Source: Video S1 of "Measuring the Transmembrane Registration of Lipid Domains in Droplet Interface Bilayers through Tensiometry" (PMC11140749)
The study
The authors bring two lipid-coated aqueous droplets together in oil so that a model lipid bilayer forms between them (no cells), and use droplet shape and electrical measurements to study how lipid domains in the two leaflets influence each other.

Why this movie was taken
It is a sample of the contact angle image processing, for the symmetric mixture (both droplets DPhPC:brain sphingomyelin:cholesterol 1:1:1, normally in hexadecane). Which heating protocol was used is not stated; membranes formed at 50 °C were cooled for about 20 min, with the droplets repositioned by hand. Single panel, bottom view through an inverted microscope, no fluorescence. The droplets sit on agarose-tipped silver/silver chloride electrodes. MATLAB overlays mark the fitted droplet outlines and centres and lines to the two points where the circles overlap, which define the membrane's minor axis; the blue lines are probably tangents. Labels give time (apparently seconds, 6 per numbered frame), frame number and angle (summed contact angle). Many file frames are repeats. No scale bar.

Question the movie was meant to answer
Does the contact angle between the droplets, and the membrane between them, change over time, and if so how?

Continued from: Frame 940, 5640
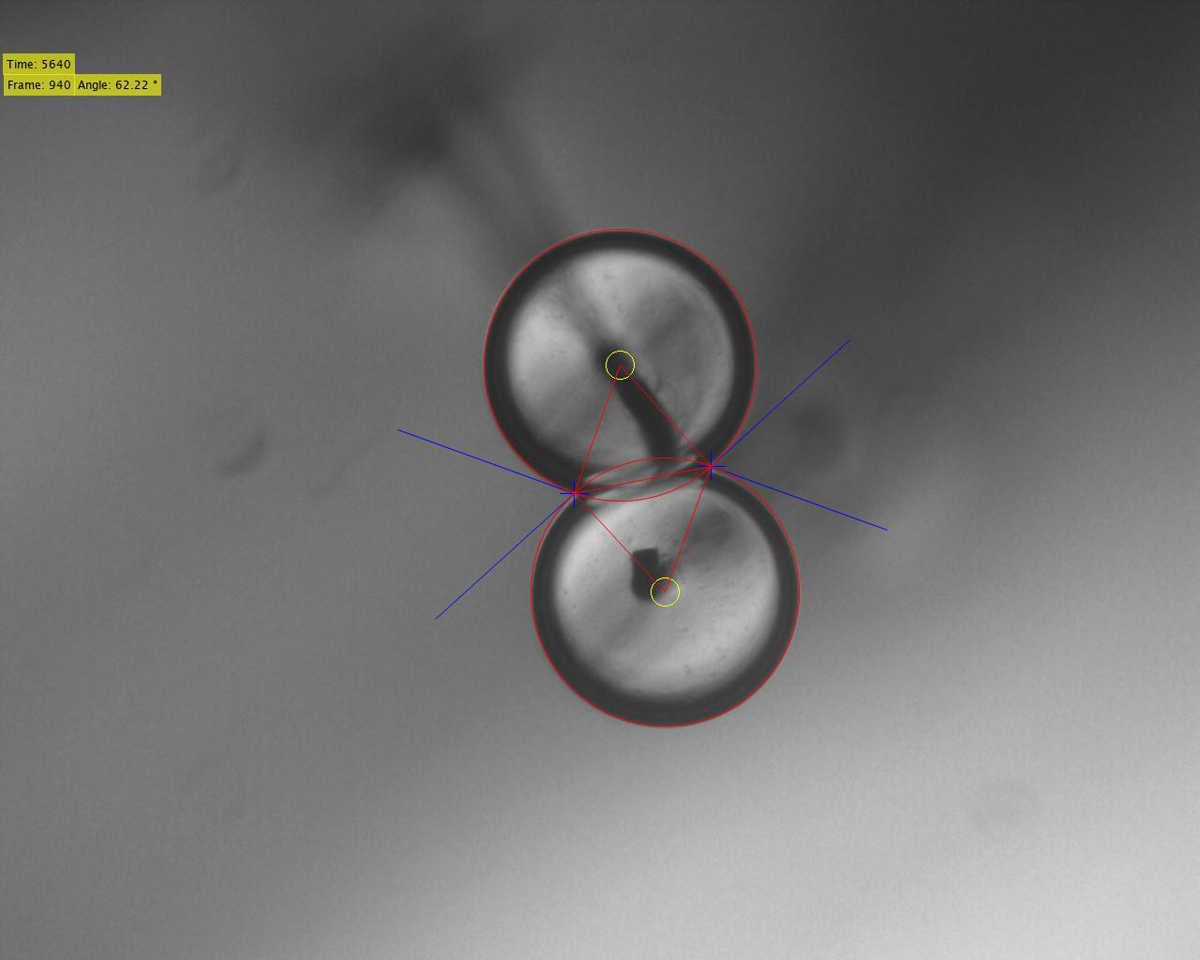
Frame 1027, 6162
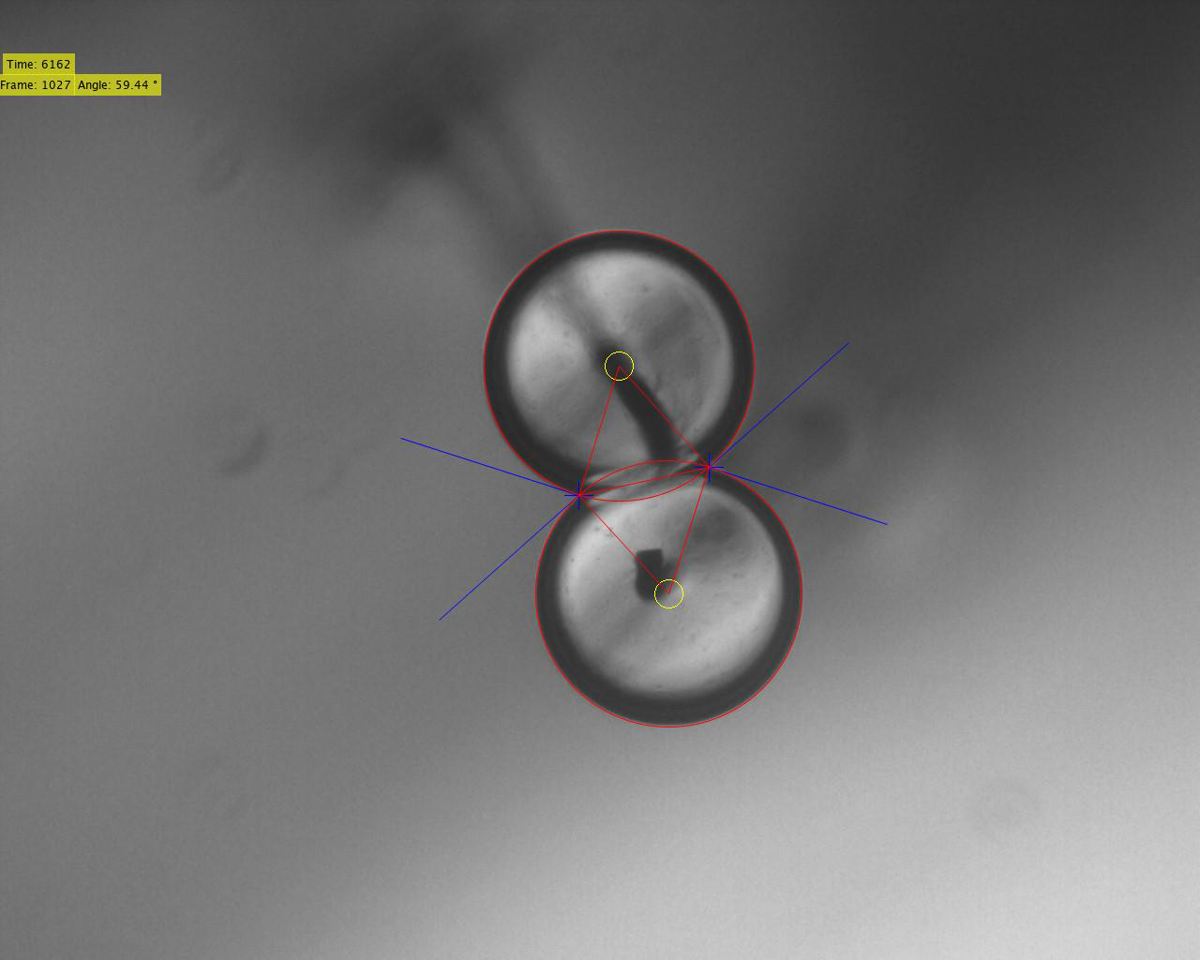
The bilayer stays intact and, beneath the scatter, still gains area slowly as its tension creeps down relative to the monolayers'. The 62.22° reading does not last: the summed angle is 58.1° at the next reading and touches 56.2–56.6° by clock 5730, then scatters up to 61.4°. About a third of the readings pass 60° but none returns to 62°, so the last jump was mostly measurement scatter rather than renewed fast zipping.

The readings in this interval nevertheless average about 59.4°, against 57.1° over the fifteen minutes to clock 5604. The contact now spans about 49–50% of a droplet diameter, and adhesion energy is about 26% of monolayer tension. Slow hexadecane loss or domain growth and alignment could produce such a rise, but the angle cannot separate them.

One droplet and its electrode slide slightly sideways together, tilting the pair by about 1°, and the membrane holds. Droplet sizes change by 1% at most, with no sign of fusion.

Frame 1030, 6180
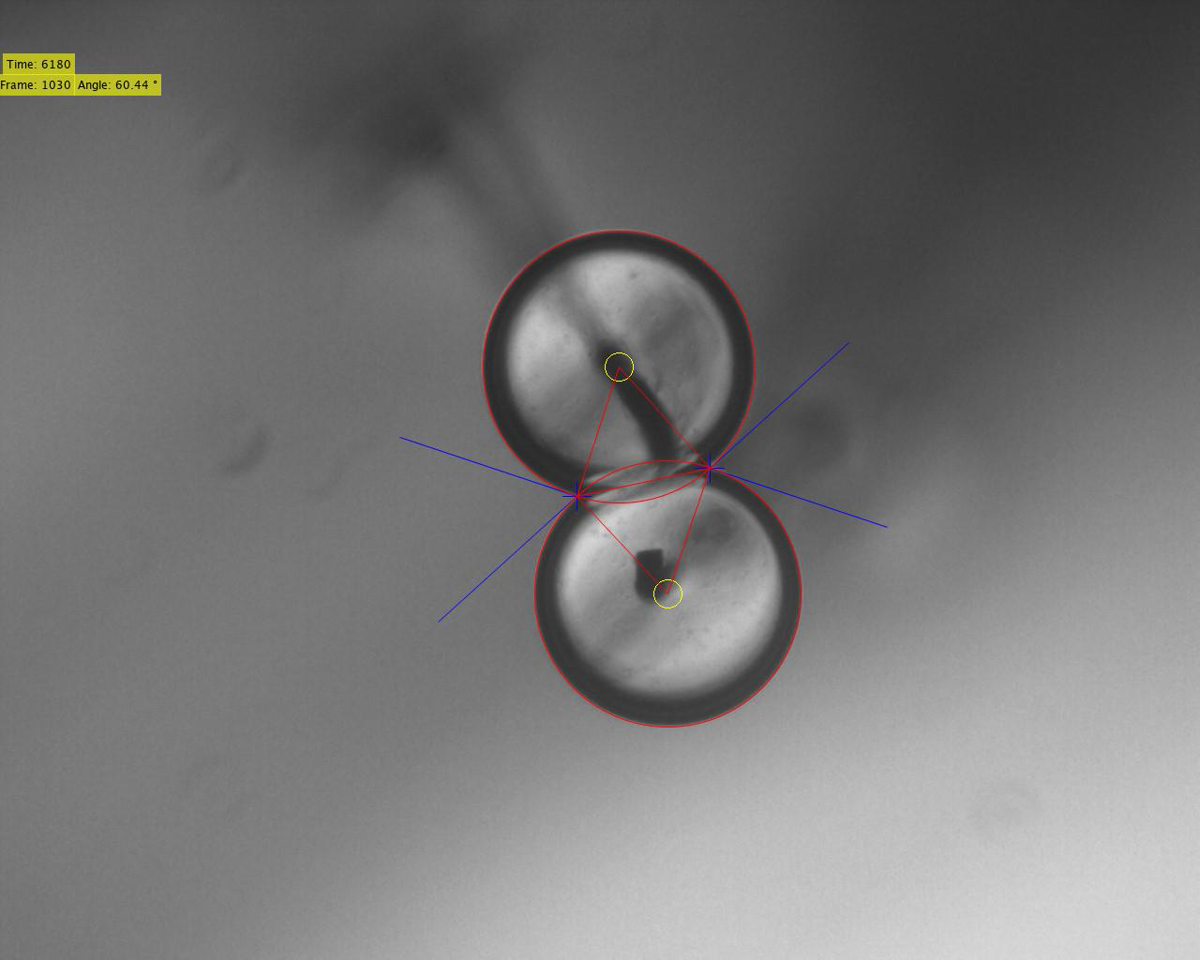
The bilayer stays intact and close to its tension balance, with no area change that can be told from scatter over these 18 s. The summed angle goes from 59.44° to 60.44°, the contact remains about 50% of a droplet diameter, and adhesion energy is about 26–27% of monolayer tension. Both droplets keep their size and their electrodes stay in place, so there is no sign of fusion, water loss or handling.

A 1° step is well within the usual spread, and it corresponds to a fitted edge shifting by only about 1% of a droplet diameter. The reading is nonetheless compatible with slow zipping, because it lies at the upper end of recent values. Hexadecane loss or domain growth and alignment could still be lowering bilayer tension gradually, but this interval is too short to test that.

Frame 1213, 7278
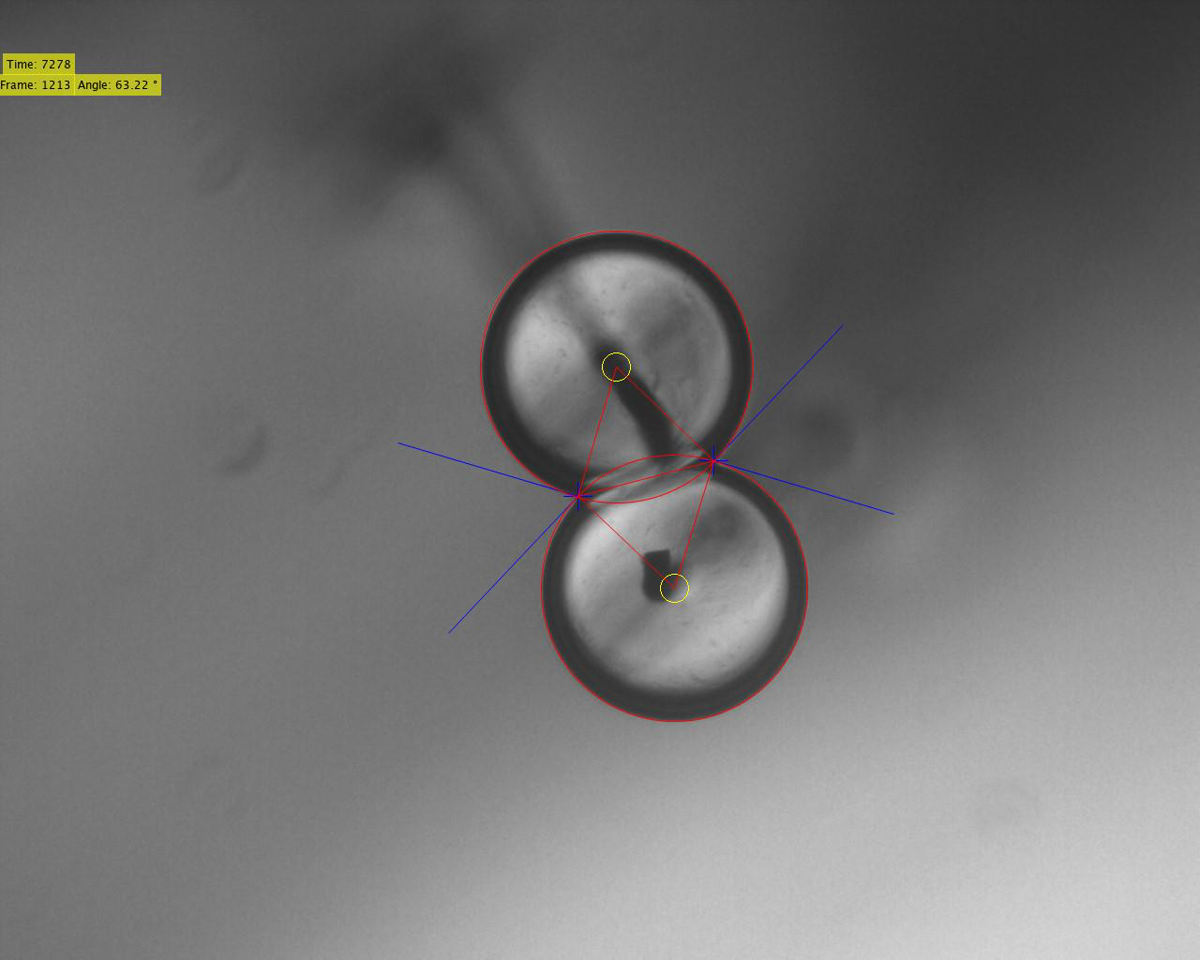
The bilayer is still slowly gaining area as its tension creeps down relative to the monolayers'. Over 18 minutes the summed angle scatters between 58.9° and 64.7°, averages about 61.4° against 59.4° before, and passes 60° in four readings of five, so the slow zipping is now better supported. It reaches 63.22° at the end, with its close neighbours at 61.3–63.1°. The contact ends near 52% of a droplet diameter, and adhesion energy goes from about 27% to about 29% of monolayer tension.

This is a gradual rise of 2–3° rather than a final jump. The droplets' own edges draw closer together while their sizes hold, as expected when monolayer is converted into membrane.

One droplet and its electrode slide sideways together, tilting the pair by about 2.4° without peeling it apart. Slow hexadecane loss or domain growth and alignment remain possible causes that this angle cannot separate.

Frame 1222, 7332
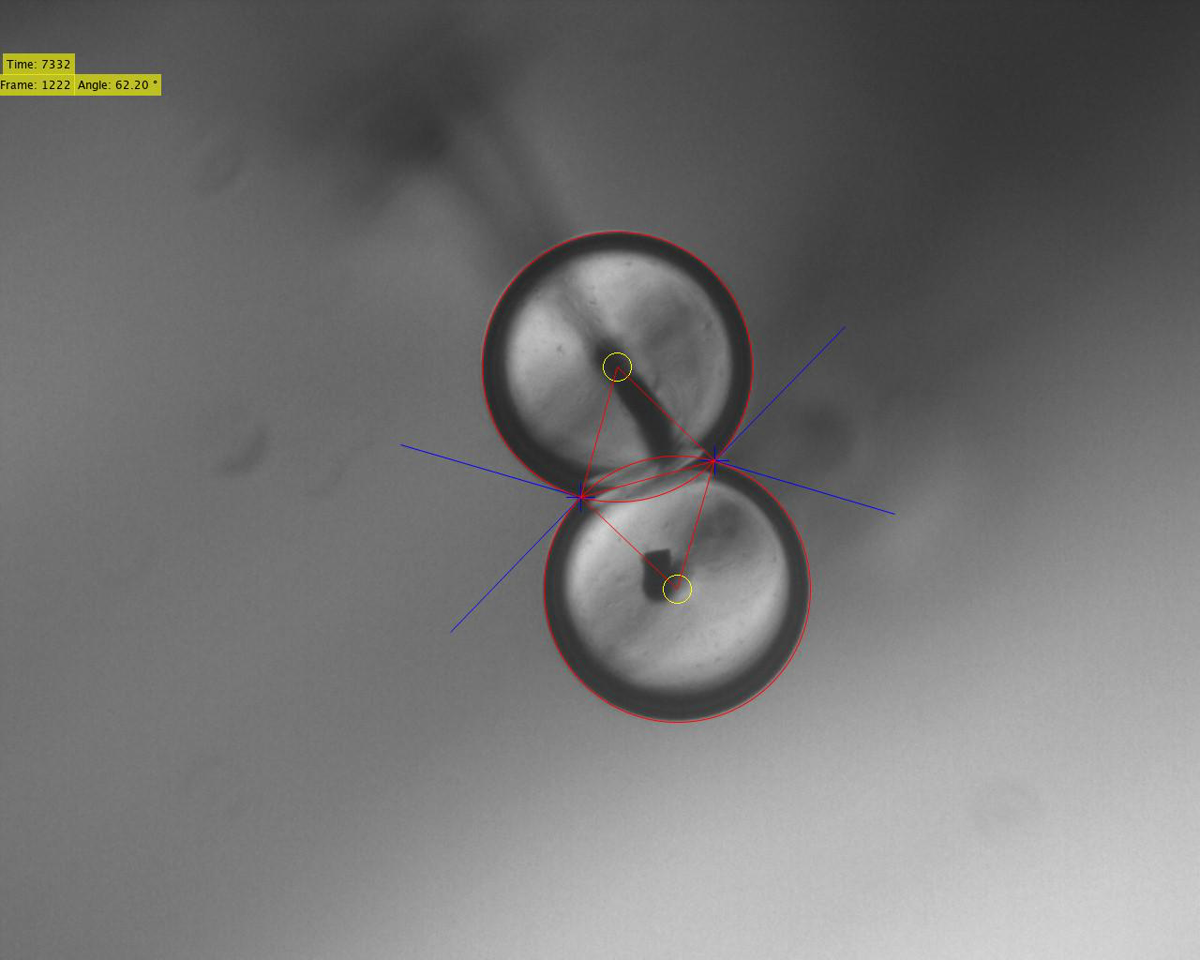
The bilayer stays intact and close to its tension balance, with no change in area that can be told from scatter over these 54 s. The summed angle runs 63.22°, 61.99°, 61.37° and 62.20°. The contact therefore still spans about 51–52% of a droplet diameter, and adhesion energy is about 27–30% of monolayer tension.

Both droplets and their electrodes stay nearly in place. One fitted outline sits slightly outside its droplet's outer edge, so the small dip is probably fitting error rather than unzipping. There is no sign of fusion, water loss or handling.

All three new readings match the level of the last few minutes, near 62°. That fits the slow zipping I inferred, with hexadecane loss or domain growth and alignment perhaps still lowering bilayer tension, but under a minute is too short to measure such a creep.

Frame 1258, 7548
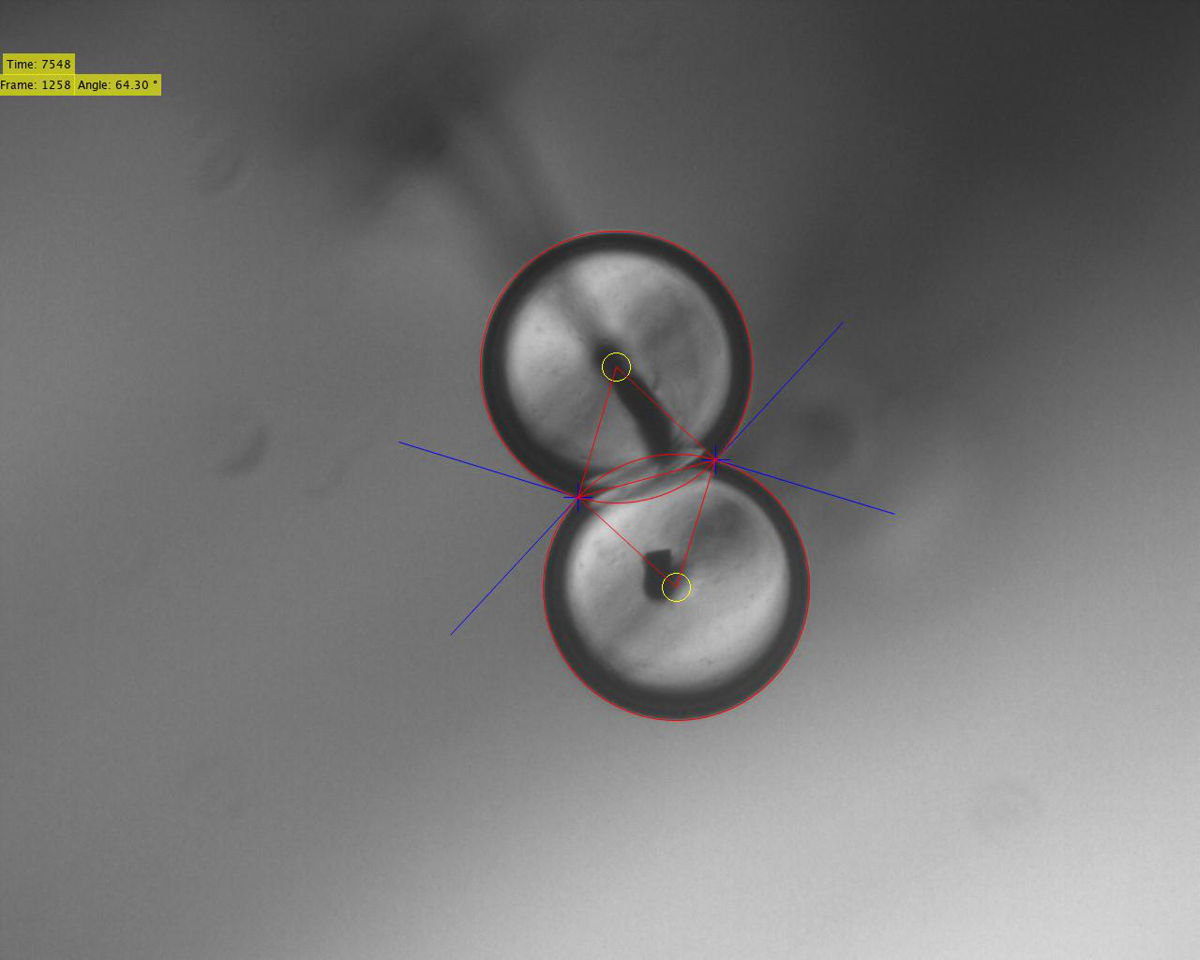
The bilayer is probably still zipping outward, with its tension creeping down relative to the monolayers'. Over 216 s the summed angle goes from 62.20° to 64.30°, but not as a steady climb: it wavers between 62.0° and 63.5° and dips to 61.1° at clock 7422 before ending at 64.0°, 63.1° and 64.3°. The underlying gain is perhaps 1–1.5°. The contact spans about 52–53% of a droplet diameter, and adhesion energy goes from about 29% to 30% of monolayer tension.

Both electrodes and the pair's tilt hold almost still, so handling or drag explains little, and nearly constant droplet sizes argue against fusion or water loss. However, the outline that sat loosely at the start fits more closely at the end, so part of the 2° is probably fitting correction, and the true rate may be nearer the slower creep seen before.

The closing readings lie near the top of the range so far, though single readings had already reached 64.7°. Slow hexadecane loss or domain growth and alignment could drive the creep; the angle still cannot separate them.

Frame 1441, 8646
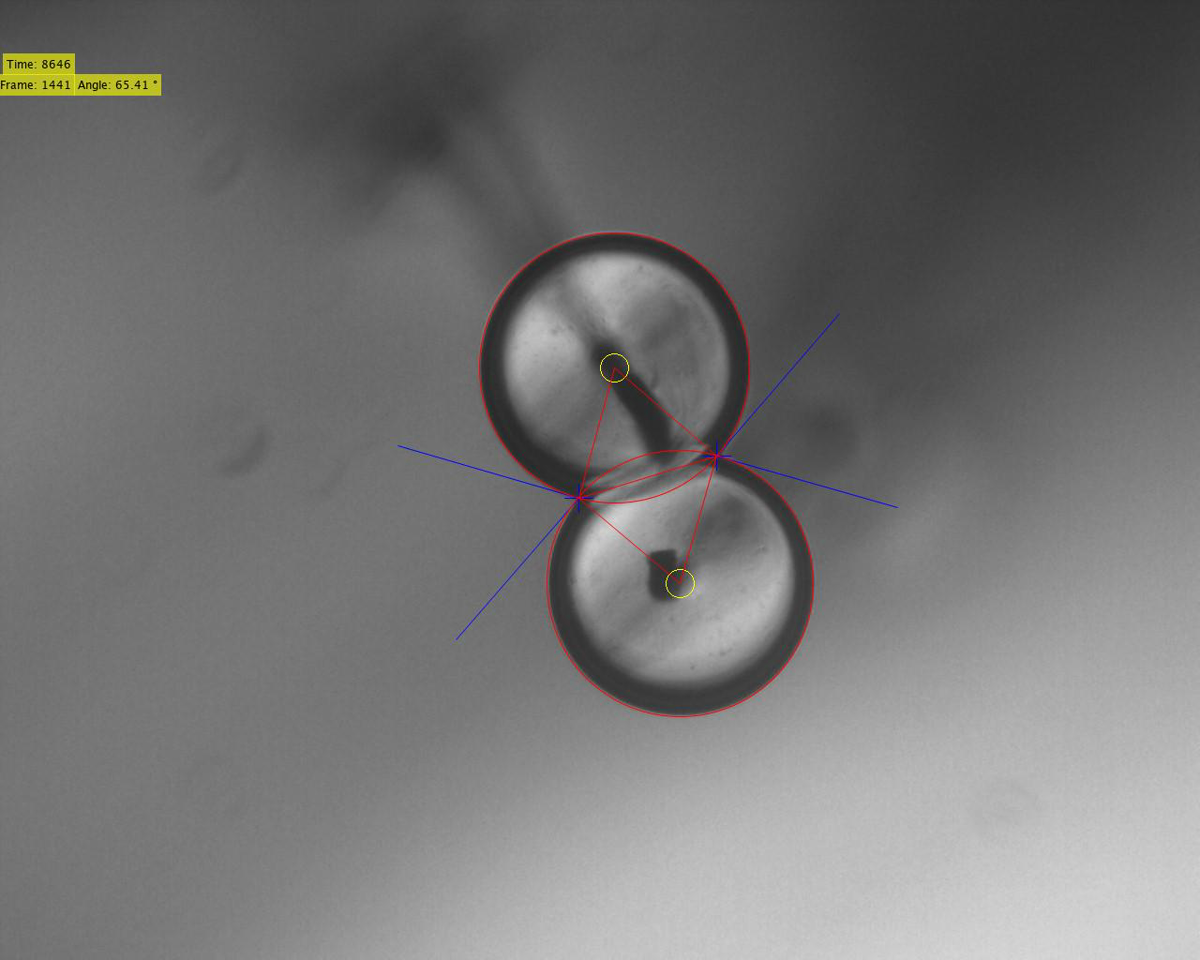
The bilayer is still zipping outward, slowly, as its tension continues to fall relative to the monolayers'. Over 18 minutes single readings of the summed angle run from 61.1° to 67.2° and end at 65.41°. They average about 63.6° in the first third and 65.6° in the last, so the rise is about 2°, more than the 1° between the endpoints. The highest values, 66.4–67.2°, come between clock 8178 and 8412, and the small decline afterwards is within the usual scatter. The contact spans about 54% of a droplet diameter, and adhesion energy reaches about 31–32% of monolayer tension. The droplet centres draw about 1% closer while their sizes hold, fitting conversion of monolayer into membrane without fusion or large water loss.

One droplet and its electrode slide sideways together, tilting the pair by nearly 2° in a gradual drift with no jump, so no single movement explains the rise. Slow hexadecane loss or domain growth and alignment could sustain this creep, and so could slow electrode drift; the angle cannot tell which.

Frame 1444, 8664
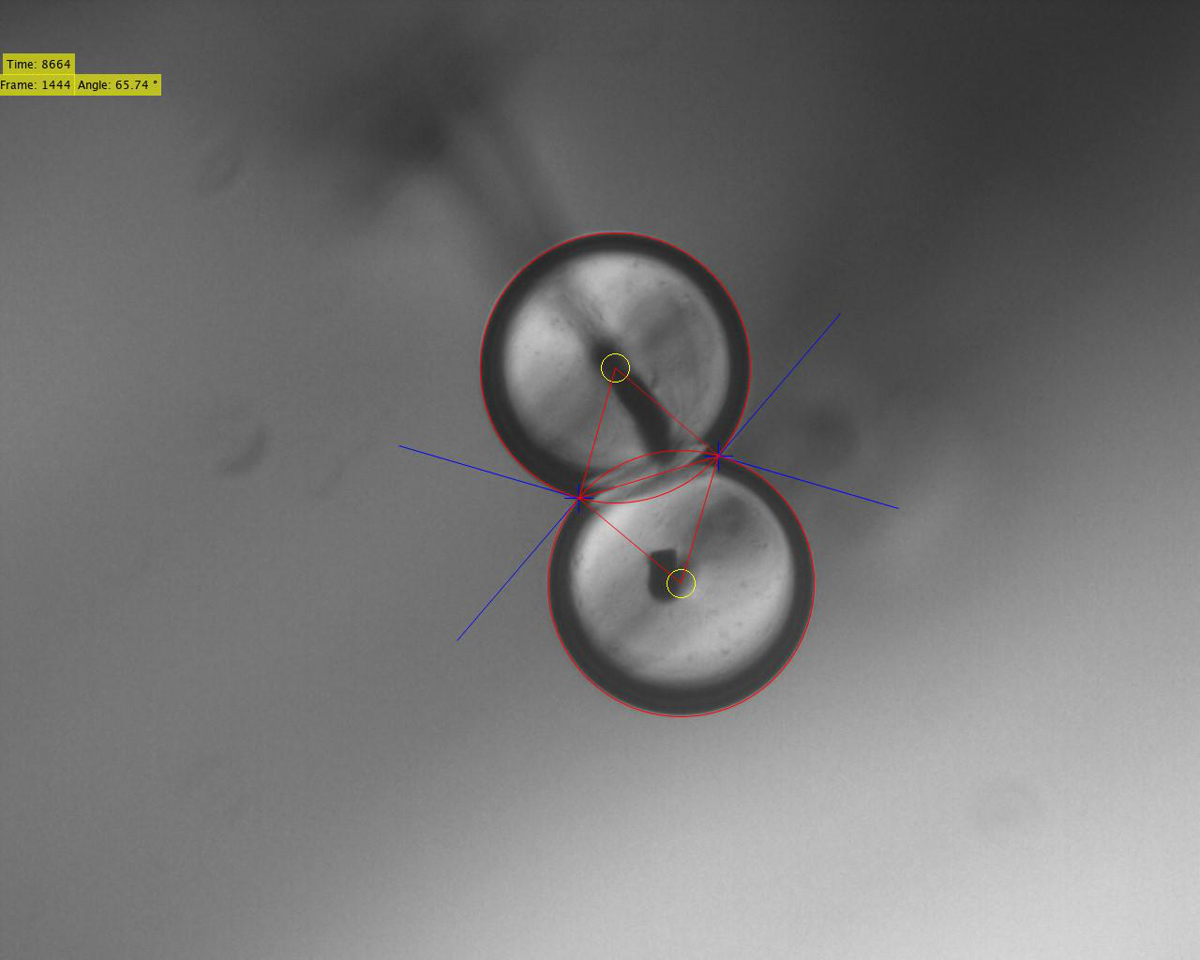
The bilayer stays intact and close to its tension balance, with no detectable change in area over these 18 s. The summed angle goes only from 65.41° to 65.74°, the contact still spans about 54% of a droplet diameter, and adhesion energy is about 32% of monolayer tension. Droplets and electrodes hold their places, so nothing suggests fusion, water loss or handling.

At the creep rate of the last 18 minutes, zipping would add only about 0.04° here, so the 0.33° rise is scatter. It shows no sign of unzipping after the slight dip before 8646.

Since clock 6, the membrane has gone from barely adhering to firm adhesion, first in quick steps that mostly coincided with electrode moves and then by slow creep lasting about two hours. If cooling began near the start, that is well beyond a 20-minute ramp, so slow hexadecane loss or domain growth and alignment more plausibly explain the late part, though the angle cannot separate them.

